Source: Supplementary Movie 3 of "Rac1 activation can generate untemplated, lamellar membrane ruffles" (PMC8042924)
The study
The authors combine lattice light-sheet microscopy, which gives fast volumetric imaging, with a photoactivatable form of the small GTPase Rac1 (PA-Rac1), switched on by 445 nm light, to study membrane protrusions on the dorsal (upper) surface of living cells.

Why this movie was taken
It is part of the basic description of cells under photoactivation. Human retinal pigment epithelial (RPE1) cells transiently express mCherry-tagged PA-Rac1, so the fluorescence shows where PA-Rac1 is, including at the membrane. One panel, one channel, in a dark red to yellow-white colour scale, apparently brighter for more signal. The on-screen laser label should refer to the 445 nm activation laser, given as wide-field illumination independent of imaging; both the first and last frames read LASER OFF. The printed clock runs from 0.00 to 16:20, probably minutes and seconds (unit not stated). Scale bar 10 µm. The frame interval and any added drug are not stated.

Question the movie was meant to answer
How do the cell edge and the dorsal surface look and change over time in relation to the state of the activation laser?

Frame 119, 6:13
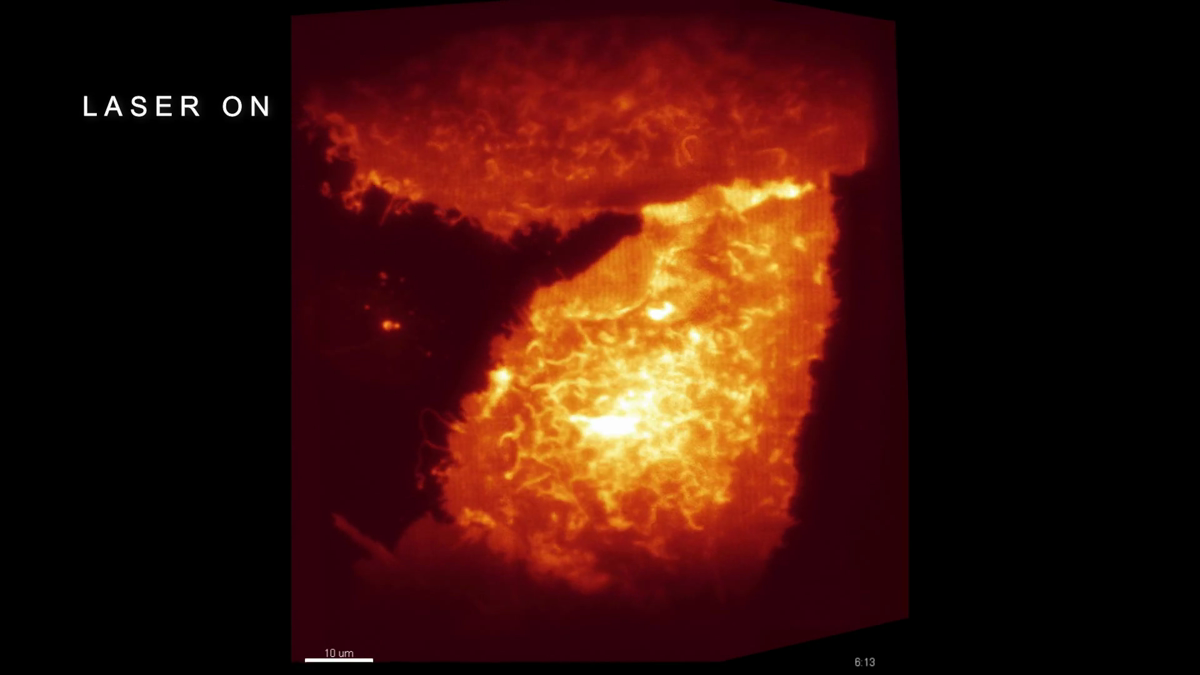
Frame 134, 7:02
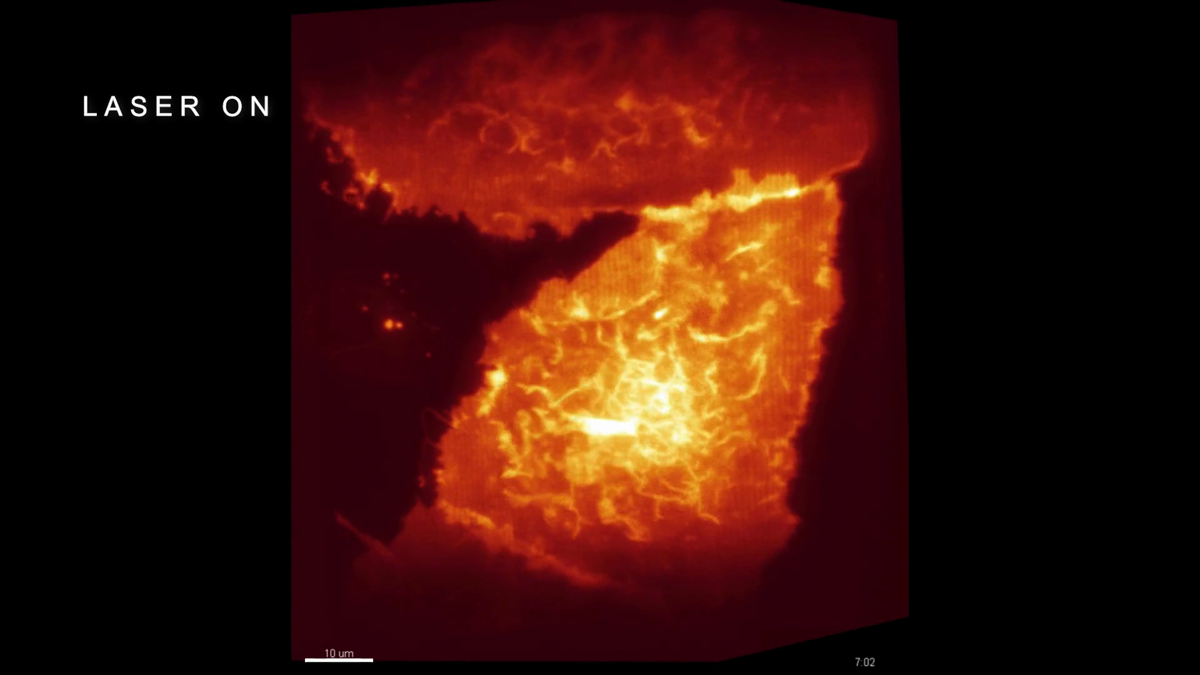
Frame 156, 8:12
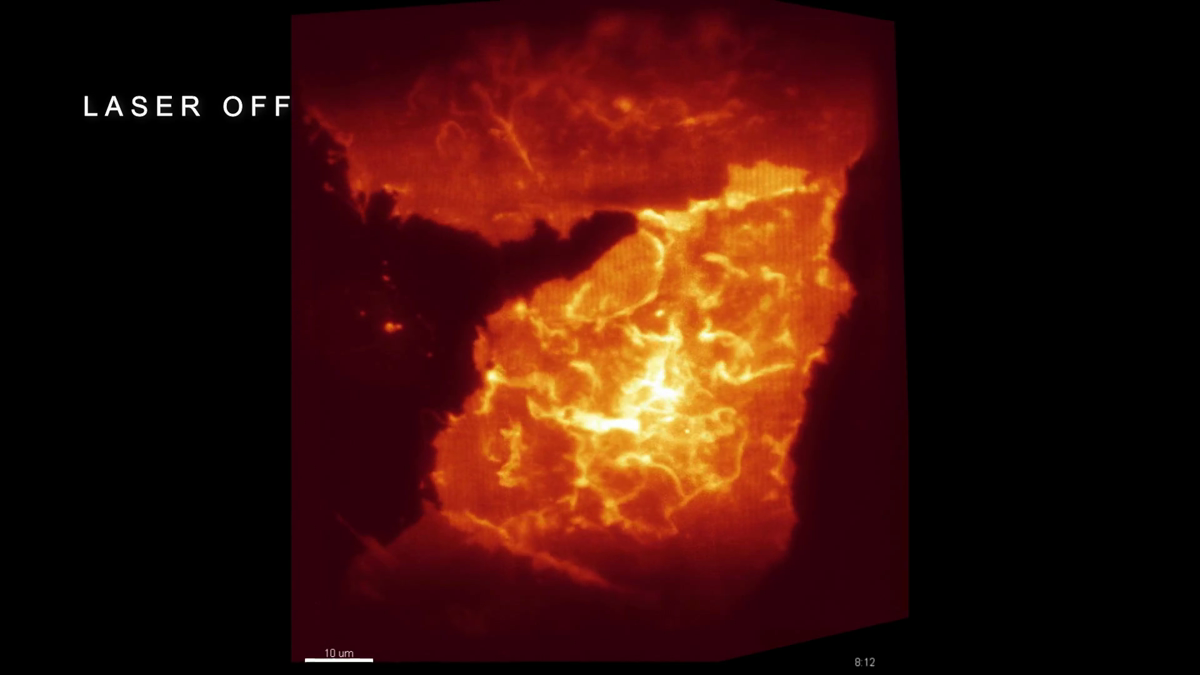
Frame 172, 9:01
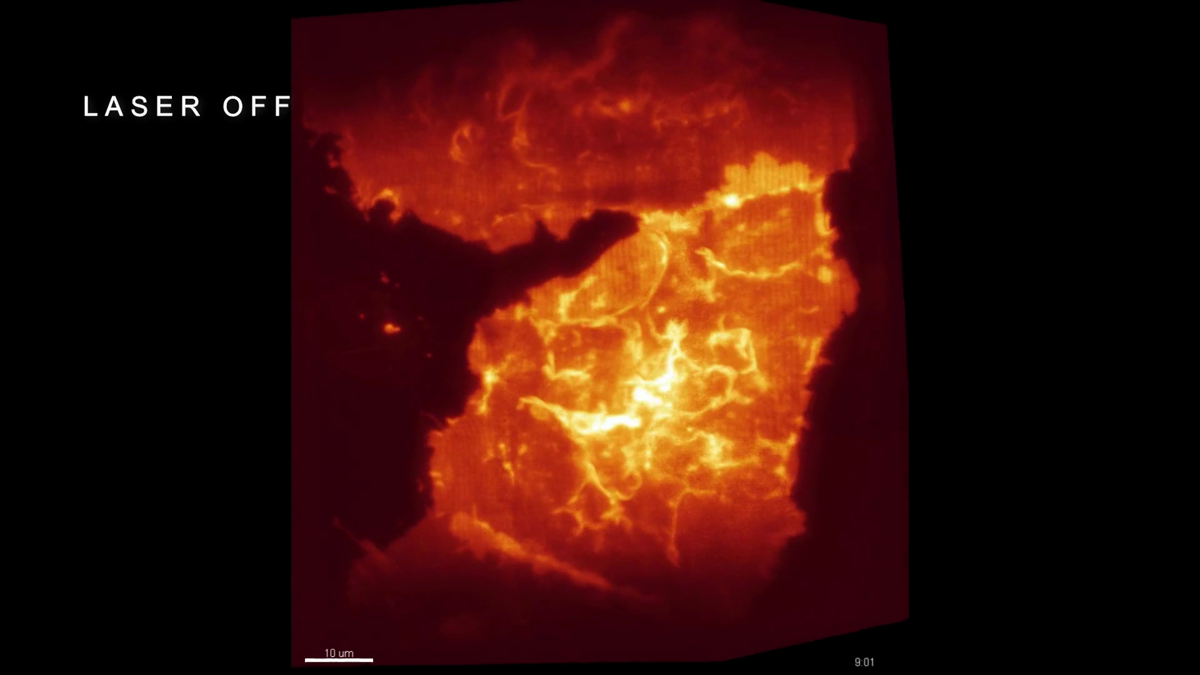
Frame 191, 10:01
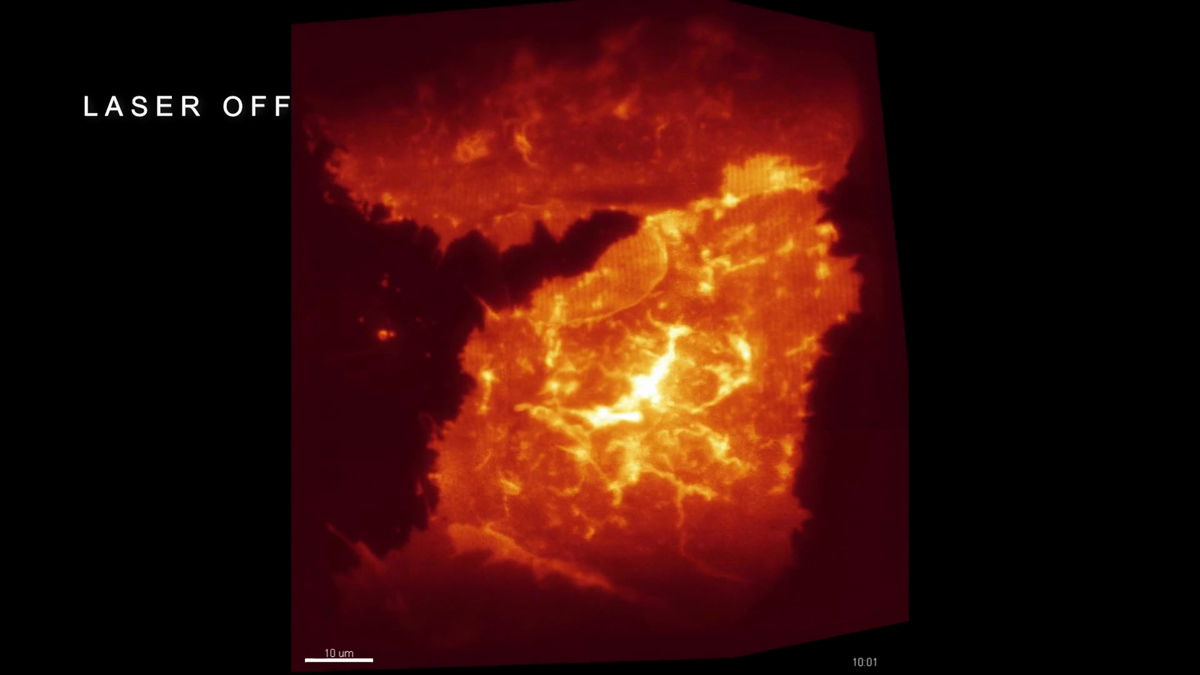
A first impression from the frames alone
Dorsal folds coarsen under light into a sparse linked network, then fragment back into wisps. Seen: many short wisps are replaced by fewer, longer, branched ridges around smooth patches. The spacing between ridges keeps widening from about 6:13 to 9:01, then the network breaks up from about 9:10 and wisps return by about 11:00. Established: Rac1 drives branched actin through WAVE and Arp2/3. Inference: the progressive widening looks like coarsening, in which ridges merge sideways and compete for a limited supply of membrane, actin or Arp2/3. A simple increase in ruffling would give more folds, not fewer. A filopodia-to-sheet switch and membrane consumption by spreading are alternatives.

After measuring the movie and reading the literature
Light-made cell folds merge into a sparse network
In two cells in this movie, and a third in a companion movie, switching on a light-sensitive form of the protein Rac1 replaced many tiny wisps on the cell top with fewer, longer folds, which outlasted the light by a few minutes before wisps returned; the source paper already reports the merging.

What cannot be tested here comes first: there are no raw volumes, actin or tension markers, or light-insensitive control, so mechanism and true contact in three dimensions stay open.

What is seen: under activating light the top of the cell changes from a lawn of short wisps to a sparse web of long folds, then returns. This holds in 2 of 2 cells here and, by eye, in the cell of Movie 2, whose counts are noisy. In the main cell, separate folds in a fixed patch number 60.7 before light, 27.7 at the low plateau and 68.7 at the end, and mean length goes from 5.0 to 9.8 to 4.4 um. The small neighbour patch goes from 15.1 to 8.0 to 15.6. Blur and viewing angle do not reproduce it. Some measures are weaker: branch points do not increase overall, and one gap measure does not return to baseline.

The timing needs correction. Light is on only in frames 109-141. About half of the loss comes in the light, the rest in roughly the next minute, while texture scale is flat from about frame 149. Fraying starts at frames 175-187, but the count stays low until about 10:00 and half-recovers 216 s after light-off, later than the reader's 9:10.

How do the folds become fewer? Close views show lengthening, meeting and lasting junctions. In the one cell counted, segmented merges exceed splits by about 25 against a fall of about 34 pieces, but 4-9 of these would be expected from the pre-light rate, and the final loss is mostly disappearance (my sums). So joining is supported during light, in projection. Competition for limited membrane, actin or Arp2/3 is not shown: near-constant fold length is imposed by my threshold, and no supply was measured. Rac1 acting through WAVE and Arp2/3 is established knowledge, not measured here.

The source paper already says this, citing this very movie: filopodia decrease, puncta lengthen, and ruffles 'grow and merge with one another, resulting in formation of complex branched geometries'. Fig. 3a shows wisps, web, wisps; 3b-c mark branching and a merger. The Discussion says the organisation persists at least a few minutes after light-off. Macrophage ruffle collisions and microridges growing from puncta are related.

What is left is a time course from essentially one cell and a one-against-one difference in reversion time. The result is real, expected for this system and already published.

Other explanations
1. Coarsening by competition for limited membrane, actin or Arp2/3 (first reader): about 15% as a main driver. For: fewer, longer ridges, clear patches, late disappearance. Against: texture scale stops growing near frame 149; no supply was measured. Untested.
2. Filopodia-to-sheet switch without real merging: about 20%. For: the paper reports fewer filopodia; branch points do not increase; part of the merge excess is baseline. Against: visible junctions and the merge excess during light. It is also a component of the best explanation.
3. Membrane taken up by edge spreading: about 10% as sole cause. For: the edge looks broader and smoother. Not measured.
4. Contraction after light-off gathering folds centrally: about 40% for the post-light phase only. For: a bright central lump at frames 180-206 and collapse in the paper. Untested.
5. Blur, bleaching, view rotation or noise as the whole effect: under 3%.
These overlap, so the figures do not sum to 100%.

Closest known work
Nearest: PMC8042924 (source; opened, text passages and figures): same phenomenon and same movie. Left over: a ridge-number and recovery time course from essentially one cell.
PMC8355319 (opened at passages): macrophage ruffles collide, mostly forming macropinosomes. Same: ruffles meet. Differs: cell type, no optogenetics, no network time course in those passages.
PMC6704121 (opened at passages): zebrafish microridges arise from actin puncta and need Arp2/3 for formation and maintenance. Differs: developmental, hours.
PMC8203412 (not opened, abstract only): PA-Rac1 ruffles and cups in macrophages, closure or tubules after light-off.
PMC5481797 (not opened, abstract only): circular dorsal ruffles as fronts in a mass-conserving bistable model.

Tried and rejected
Absolute-threshold ridge measure: confounded by falling brightness and baseline joining; replaced by contrast-normalised segmentation. First neighbour region included the main cell; rejected. A check failed for memory; redone as a check. Clock crops were blank; times are interpolated. Blur, noise and view rotation rejected as whole causes. Movie 2 labels could not be read reliably by pixel count, so were read by eye. Competition, 3D contact and a light-only control could not be tested with the files available.

